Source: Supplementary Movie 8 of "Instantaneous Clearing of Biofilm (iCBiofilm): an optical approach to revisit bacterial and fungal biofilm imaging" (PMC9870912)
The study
The authors make thick microbial biofilms transparent by soaking them in a medium that matches their refractive index, so that the full depth can be imaged by fluorescence microscopy. A version without fixation is used to film living biofilms.

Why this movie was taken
It is the PBS-treated condition, without antimicrobial, in a set of movies testing antimicrobials on living biofilms; companion movies use vancomycin and nisin A. The biofilm is Staphylococcus aureus MR23, a methicillin-resistant clinical isolate. Syto 9 (green, labelled Live) enters all cells; propidium iodide (red, labelled Dead) enters only cells with damaged membranes. After a title card, a single panel shows a 3D rendering in a box about 650 by 650 µm wide, with a z axis marked to 110 µm. Scale bar 200 µm. The printed clock (apparently h:min:s) reads 01:00:00 in the last frame; the interval between frames, the microscope and the clearing medium are not stated for this movie.

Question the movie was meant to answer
How are green and red signals distributed in a PBS-treated biofilm, and do they change during the recording?

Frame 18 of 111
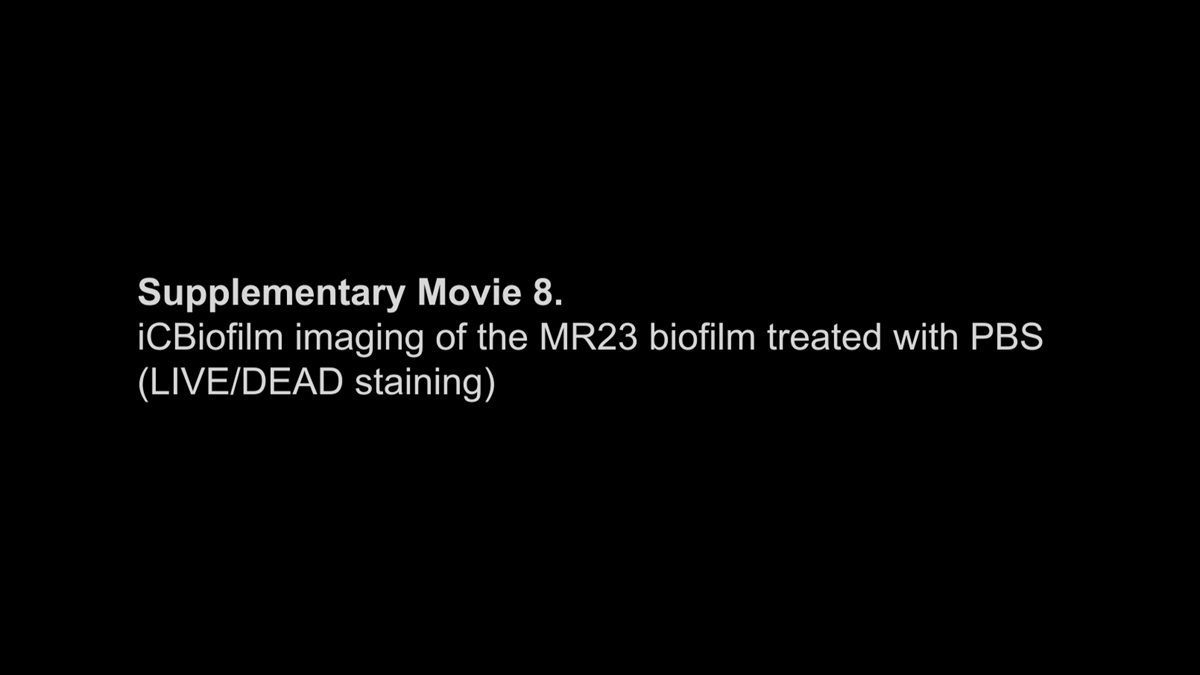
The system is a biofilm of Staphylococcus aureus MR23, a methicillin-resistant clinical isolate: non-motile cocci that divide in place and stay bound to one another in a matrix they make themselves. In S. aureus generally, that matrix combines surface and secreted proteins, extracellular DNA released by lysing cells and, in some strains, the polysaccharide PIA; which of these dominates in MR23 is not given here. In thick biofilms, cells consume oxygen and nutrients faster than these diffuse inward, so deep cells often grow slowly and tolerate antibiotics, and some die even without a drug.

Two nucleic-acid dyes test the cells' membranes. Syto 9 enters every cell, whereas propidium iodide is kept out by an intact membrane and, once inside, binds nucleic acid and tends to mask Syto 9. Propidium iodide therefore reports membrane damage rather than death itself, and it can also bind extracellular DNA.

PBS supplies no antimicrobial and no nutrients, so this condition probes baseline damage, its distribution, and any drift caused by starvation, dyes, clearing medium or illumination. Vancomycin and nisin A effects must be judged against it. This frame is only the title card, confirming MR23, PBS and LIVE/DEAD staining; the biofilm's state cannot yet be read.

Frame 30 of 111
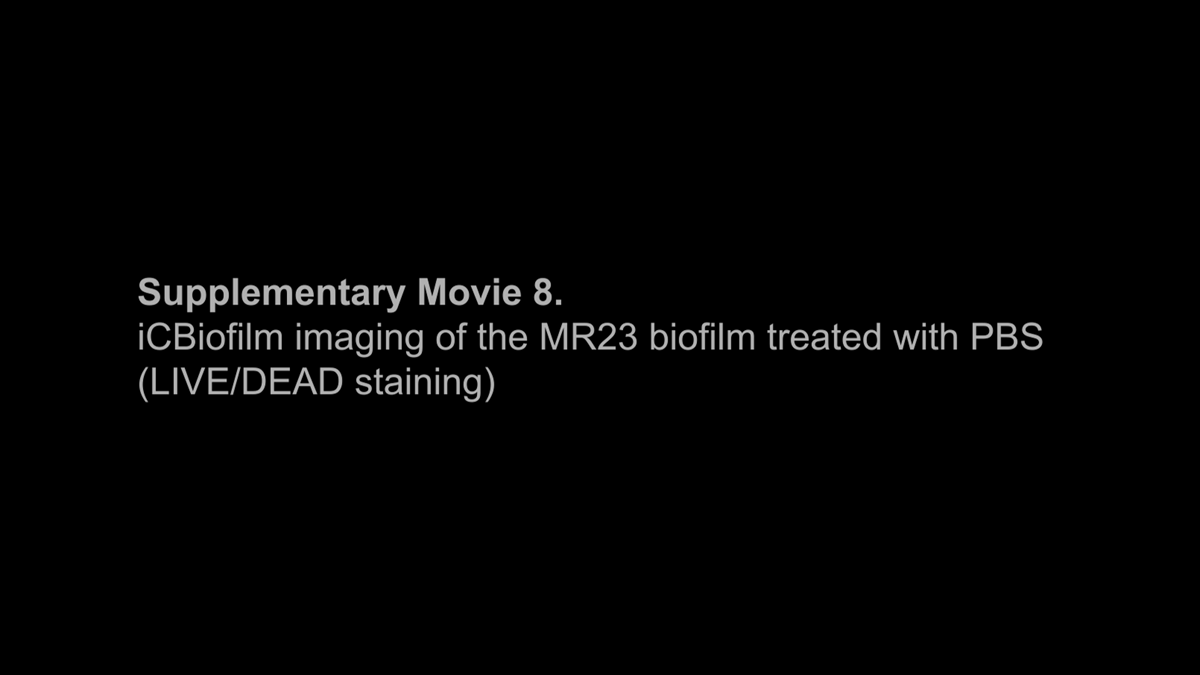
The MR23 biofilm has not yet appeared: the title card is only fading, so nothing can be said about the cells' membranes, and no time in PBS has been documented.

The comparison this control serves can be made sharper, though. From other work, nisin A binds lipid II and opens pores in the membrane, so it can admit propidium iodide within minutes. Vancomycin also targets lipid II but blocks cell wall synthesis, so membrane damage usually comes later and depends on growth. PBS does neither. If the cocci keep their membranes sealed through the hour, Syto 9 should stay dominant and propidium iodide should stay confined to cells, or extracellular DNA, already accessible at the start. A steady rise in propidium iodide here would instead point to starvation, the clearing medium, light damage or slow dye penetration.

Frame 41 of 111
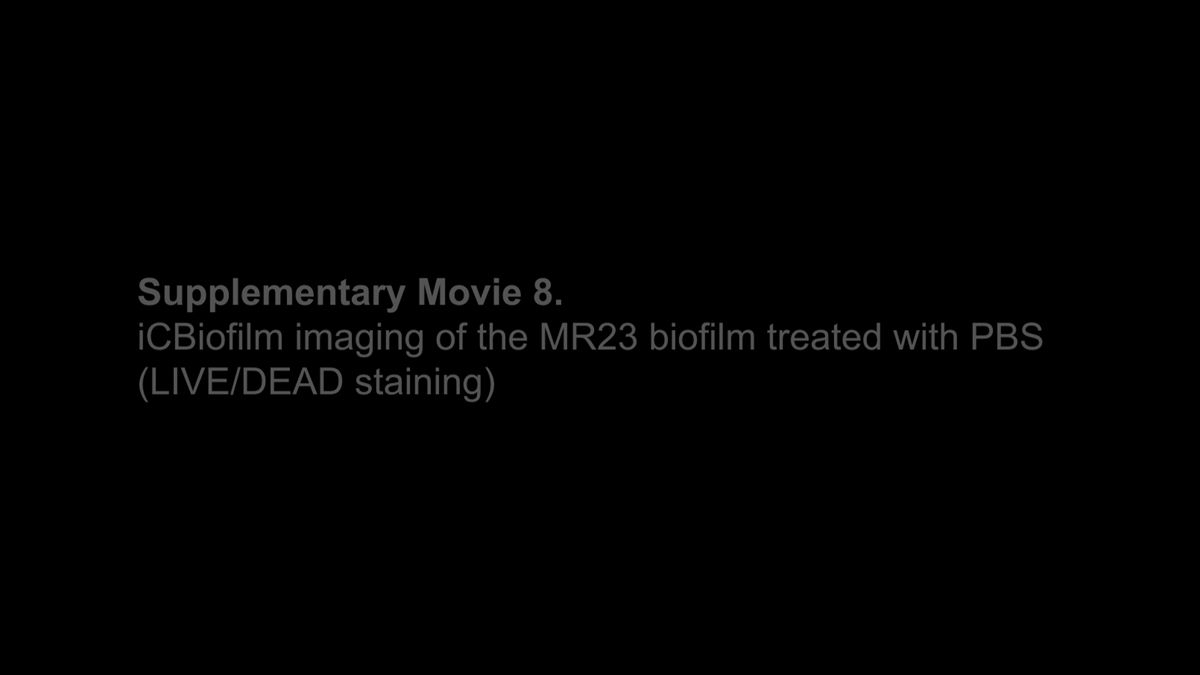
The MR23 biofilm is still out of view behind the fading title card, so these frames give no evidence about its membranes and none of the hour in PBS has been shown.

One expectation is worth setting before the cells appear. S. aureus can divide about every half hour in rich medium, but cocci in PBS have only stored reserves and whatever the matrix holds, so they probably divide little in an hour. If Syto 9 brightens or spreads, dye uptake would therefore be a likelier cause than growth. Each coccus is only about 1 µm across, so in a field roughly 650 µm wide the signal will mostly describe local populations: a mixed region could hold sealed and leaky cells side by side, or propidium iodide on extracellular DNA among intact cells.

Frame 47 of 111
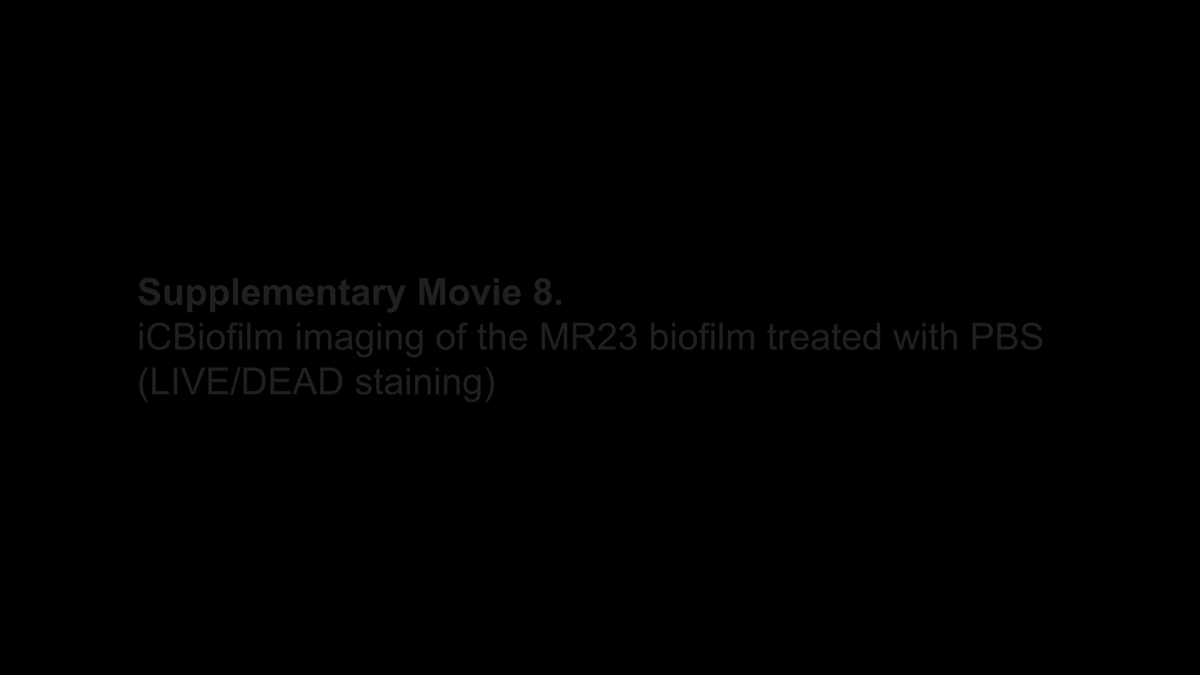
The MR23 biofilm is still hidden: the title card has nearly faded to black, so no Syto 9 or propidium iodide signal has been recorded and the cocci's membrane state remains unknown.

When the biofilm appears, the depth at which propidium iodide sits will help separate the causes of any damage. Cells that died during growth from lack of oxygen or nutrients would probably leave signal in deep regions or in clusters, present from the first time point. Harm from the bathing fluid should start in the cocci at the exposed surface and move inward. Slow dye penetration could produce the same inward march without any new damage, so direction alone will not settle it. Clearing reduces the loss of light with depth, which makes a dim interior more likely to reflect few cells or little dye.

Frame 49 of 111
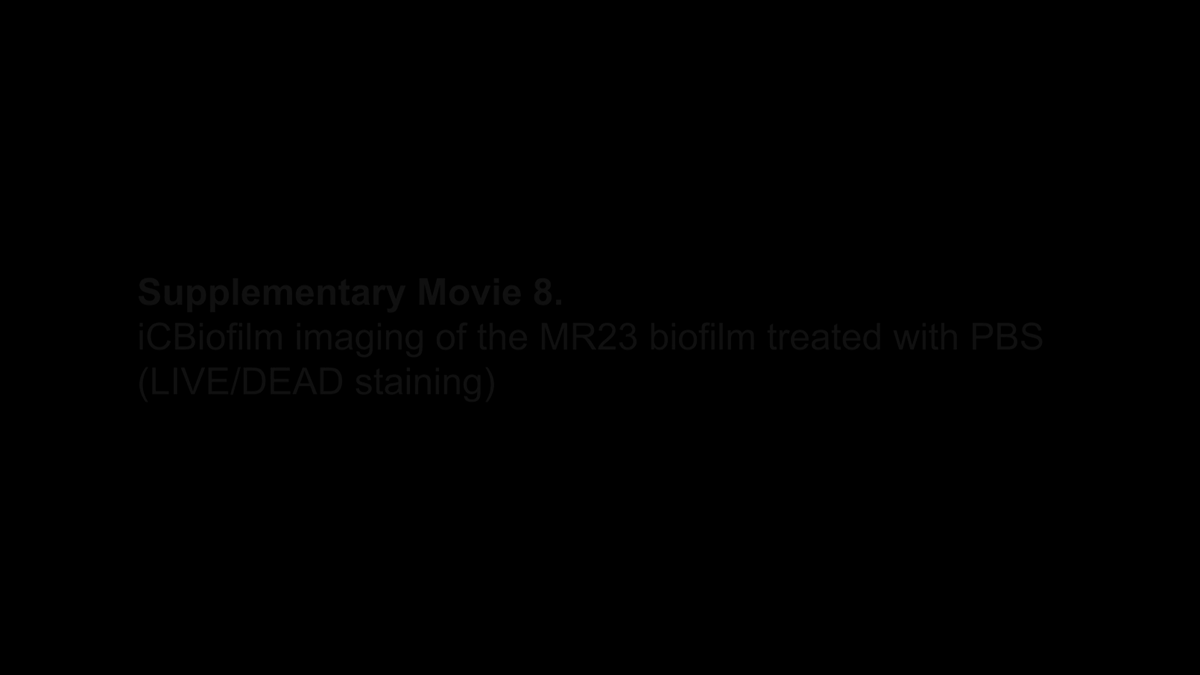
The MR23 biofilm has still not come into view: only the last trace of the title card remains, so these frames add nothing about the cocci's membranes or their hour in PBS.

One more point bears on how the first biofilm view should be read. PBS is roughly isotonic, and staphylococci tolerate wide swings in salt because a thick peptidoglycan wall bears their turgor, so the buffer alone is unlikely to burst many cells within an hour. Starved cocci can also keep propidium iodide out while barely metabolizing, since the lipid bilayer remains a barrier to this charged dye even when energy runs low. Persistent Syto 9 without added propidium iodide would therefore show that membranes stayed sealed, but not that the cells were active or able to grow again.

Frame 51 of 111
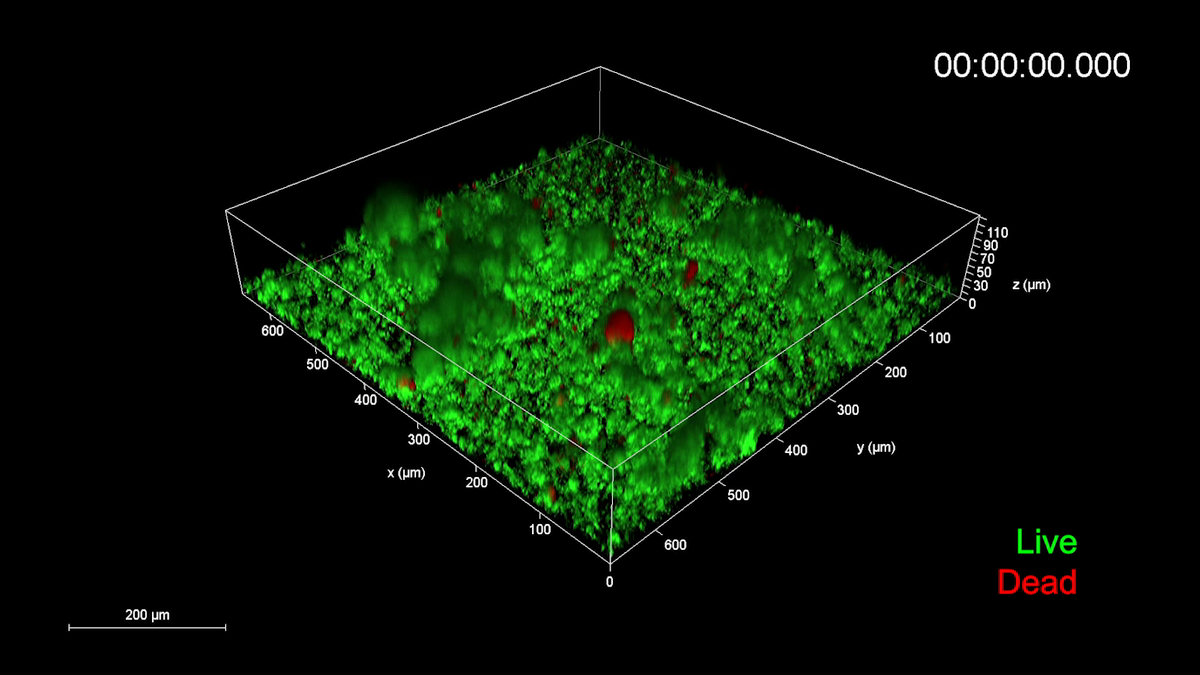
At the start of the recording, most MR23 cocci already hold a membrane barrier: Syto 9 dominates a carpet of small cell clusters covering the floor, with smoother mounds, tens of micrometres across, rising from it. Mounds like these usually form when daughter cocci stay bound in matrix and pile up, though settled aggregates could look similar.

Propidium iodide marks scattered specks and a few compact patches, the largest a dome roughly 40 µm wide with mixed signal at its base. A body that size could hold thousands of cocci, so the damage is shared by a local population. Its sharp border beside Syto 9-dominated neighbours argues against uniform harm from the bath; a microcolony that died or lysed during growth is likelier, but DNA-rich debris is possible. Because this is time zero, it is the baseline.

Several mounds show weaker Syto 9 without obvious propidium iodide, perhaps from looser packing or less dye, so dimness alone does not mean death. Mound interiors are largely hidden in this surface view.

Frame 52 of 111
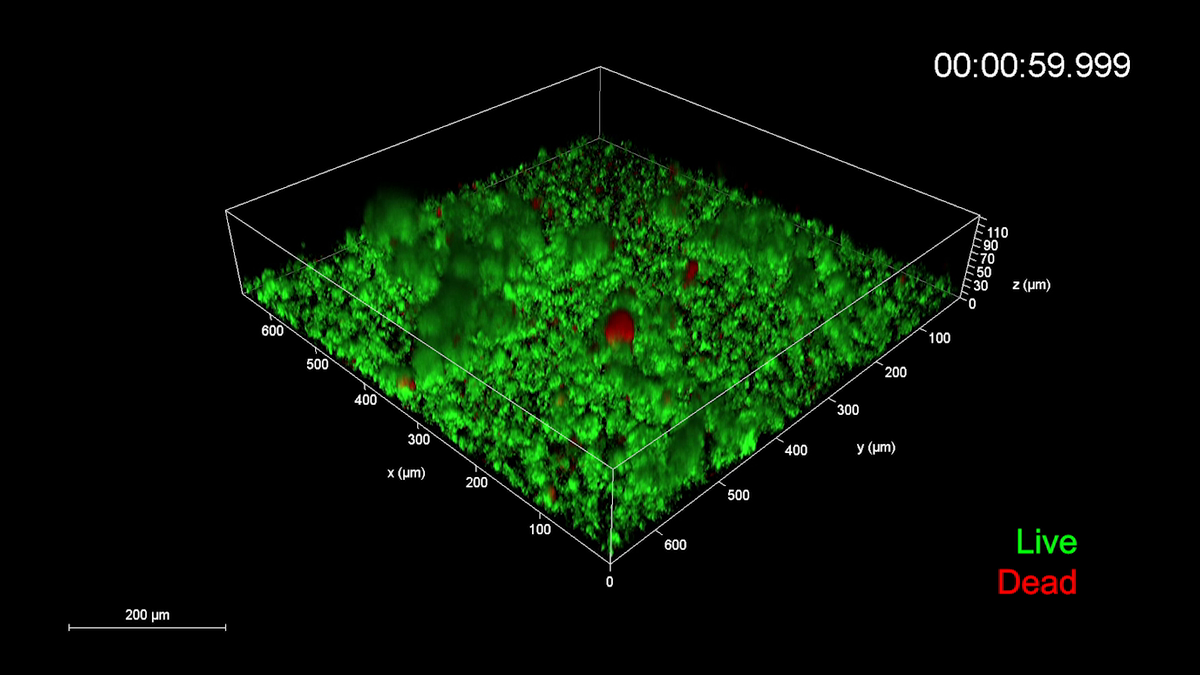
Over the first minute in PBS, most MR23 cocci keep propidium iodide out: it stays in the same dome, elongated patch and scattered specks, with no clear new sites. The cocci and their clusters also keep their positions, as expected of non-motile cells held by matrix and attachment to the floor. One change has already begun. Syto 9 drops by about a sixth in the low carpet at the far corner, against only 2-3% over the whole field, without new damaged patches. That is too fast and too local for growth or starvation, so a change in dye or focus is likelier.

The large dome keeps its sharp border and the mixed signal at its base, so damage is not visibly spreading to neighbouring cocci on this timescale. Its propidium iodide is probably bound to nucleic acid that is itself held in place, inside leaky cells or in trapped extracellular DNA, though one minute is too short to rule out slow release. The pattern gives no sign of a fast wave of dye entry, but slower penetration or gradual membrane failure remains possible.

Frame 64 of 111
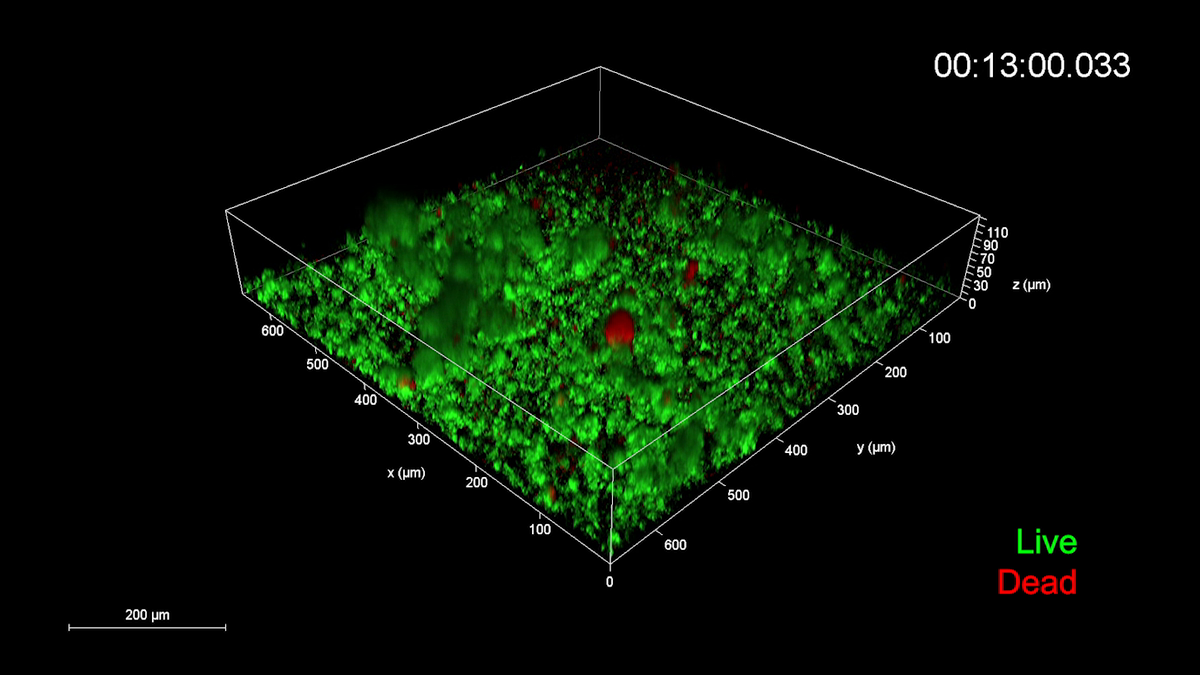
Over these 13 minutes in PBS, most MR23 cocci keep propidium iodide out: Syto 9 still dominates, the mounds hold their shape and place, and no new damaged patch appears. Syto 9 itself weakens by nearly a fifth across the biofilm. The loss is small on the mounds, about half in the carpet toward the right-hand corner, and about three quarters in the low carpet at the far corner, where gaps widen and faint propidium iodide specks stand out.

Those specks are probably older damage unmasked as Syto 9 fades, since propidium iodide itself does not brighten there; widespread membrane failure should have raised it. Bleaching or dye loss could dim Syto 9, and S. aureus stained with Syto 9 does lose signal under repeated reading (PMC4337318). Clusters shift by less than about 1 µm, so a large focus drift or tilt is unlikely, though a small one could still affect the thin floor layer.

The dome keeps its width while its propidium iodide-dominated part reaches a few micrometres further down its mixed base. Dye exchange in damaged cells, or unmasking as Syto 9 weakens, could do this without spread to neighbours.

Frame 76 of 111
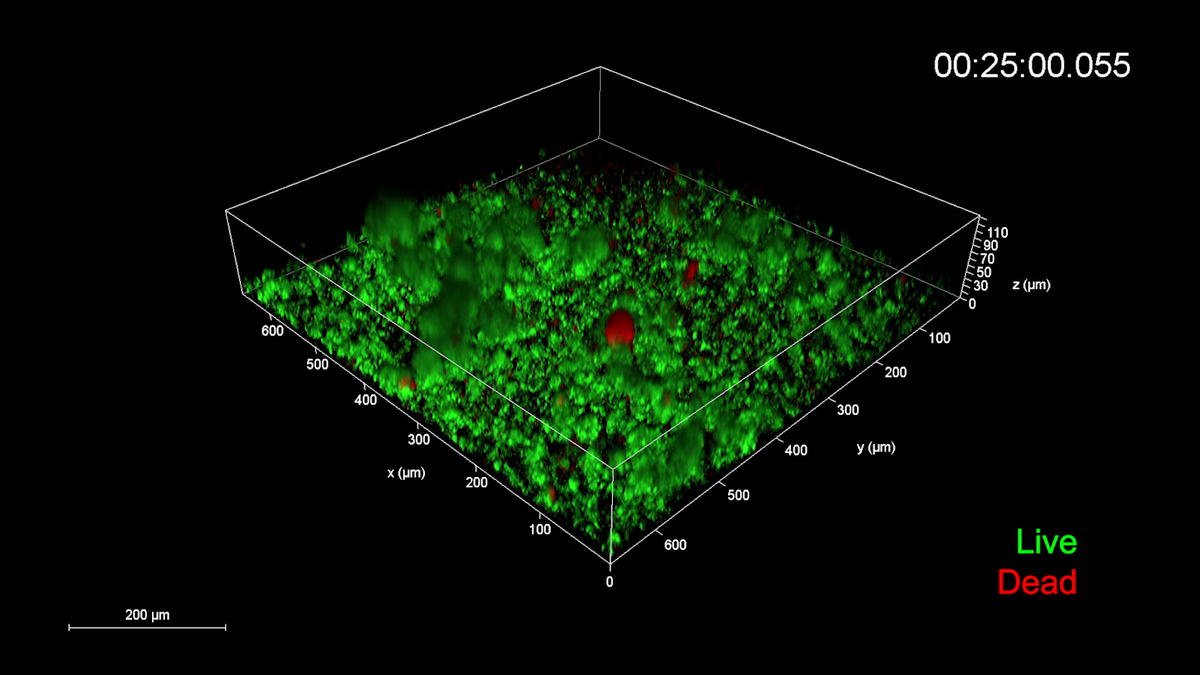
Twenty-five minutes into the recording, most MR23 cocci still keep propidium iodide out, and the biofilm holds its architecture. The mounds neither spread nor shed visible pieces, so matrix and cell-cell bonds are holding without fresh nutrients, and the clusters show no clear growth.

The propidium iodide-positive dome and elongated patch keep their borders. The shift at the dome's base has stopped: its mixed signal is about the same as at 13 minutes, and the cocci around it remain Syto 9-dominated. This strengthens the view that the damage predates the recording and that whatever leaks from the dome is not visibly harming its neighbours. No front of propidium iodide advances from the exposed surface, which weakens both bath toxicity and slow dye entry as major influences so far.

Syto 9 loses only a few percent more and levels off at about 20 minutes, at roughly four fifths of its starting level overall and one fifth in the far-corner carpet, without a rise in propidium iodide. A wave of cell death is therefore unlikely. A new balance between free and bound dye would explain a plateau, as would bleaching that slows or a small focus change.

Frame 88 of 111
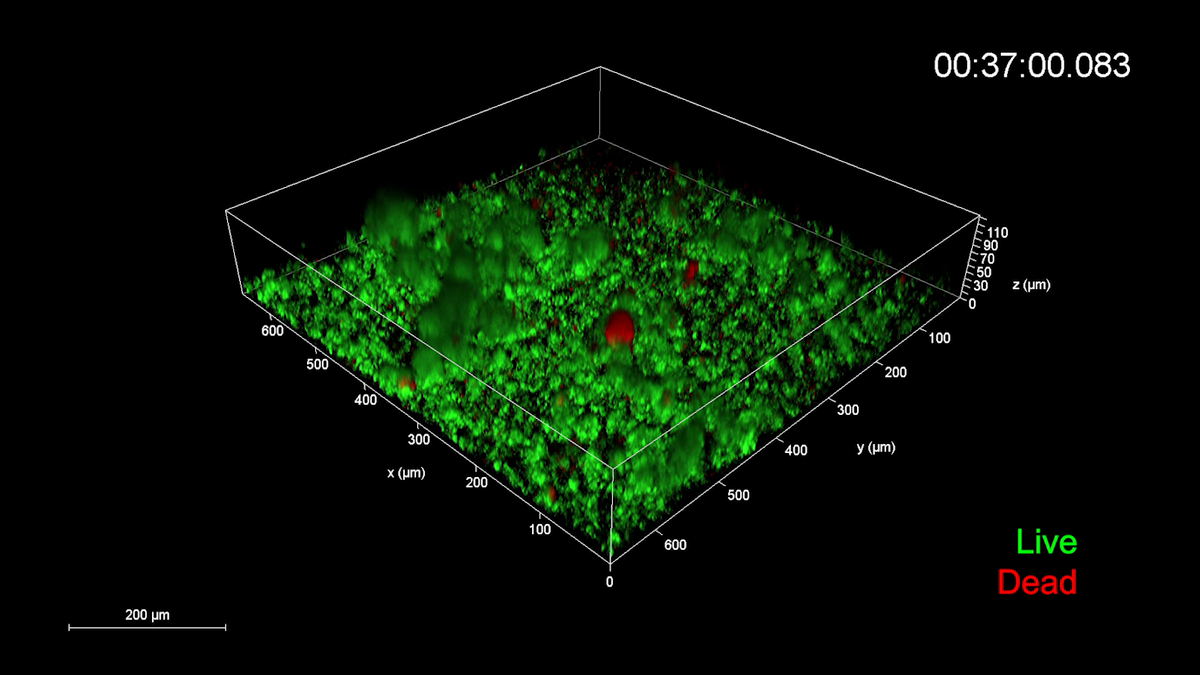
The MR23 biofilm keeps its membranes sealed and its architecture intact from 25 to 37 minutes. Most cocci still exclude propidium iodide, the mounds keep their outlines, and the dome, the elongated patch and the small specks stay where they were, with no clear new site of damage. Starvation, the bathing medium and repeated illumination have therefore not caused visible, widespread membrane failure so far, although scattered single-cell losses would be hard to see at this scale.

The main change is that Syto 9 stops falling and begins to return, slightly over the whole field and most clearly in the far-corner carpet, from about a fifth to nearly a third of its starting level. Cells that had died or detached could not regain the signal so quickly, and bleaching alone would not reverse. Dye rebinding after an early dilution, or a small focus shift being undone, now looks likelier. The dome's base also begins to look a little more mixed again, so its earlier shift probably followed the same Syto 9 drift. The dome's sharp border suggests that its stained nucleic acid is still held in place, by cell walls or matrix.

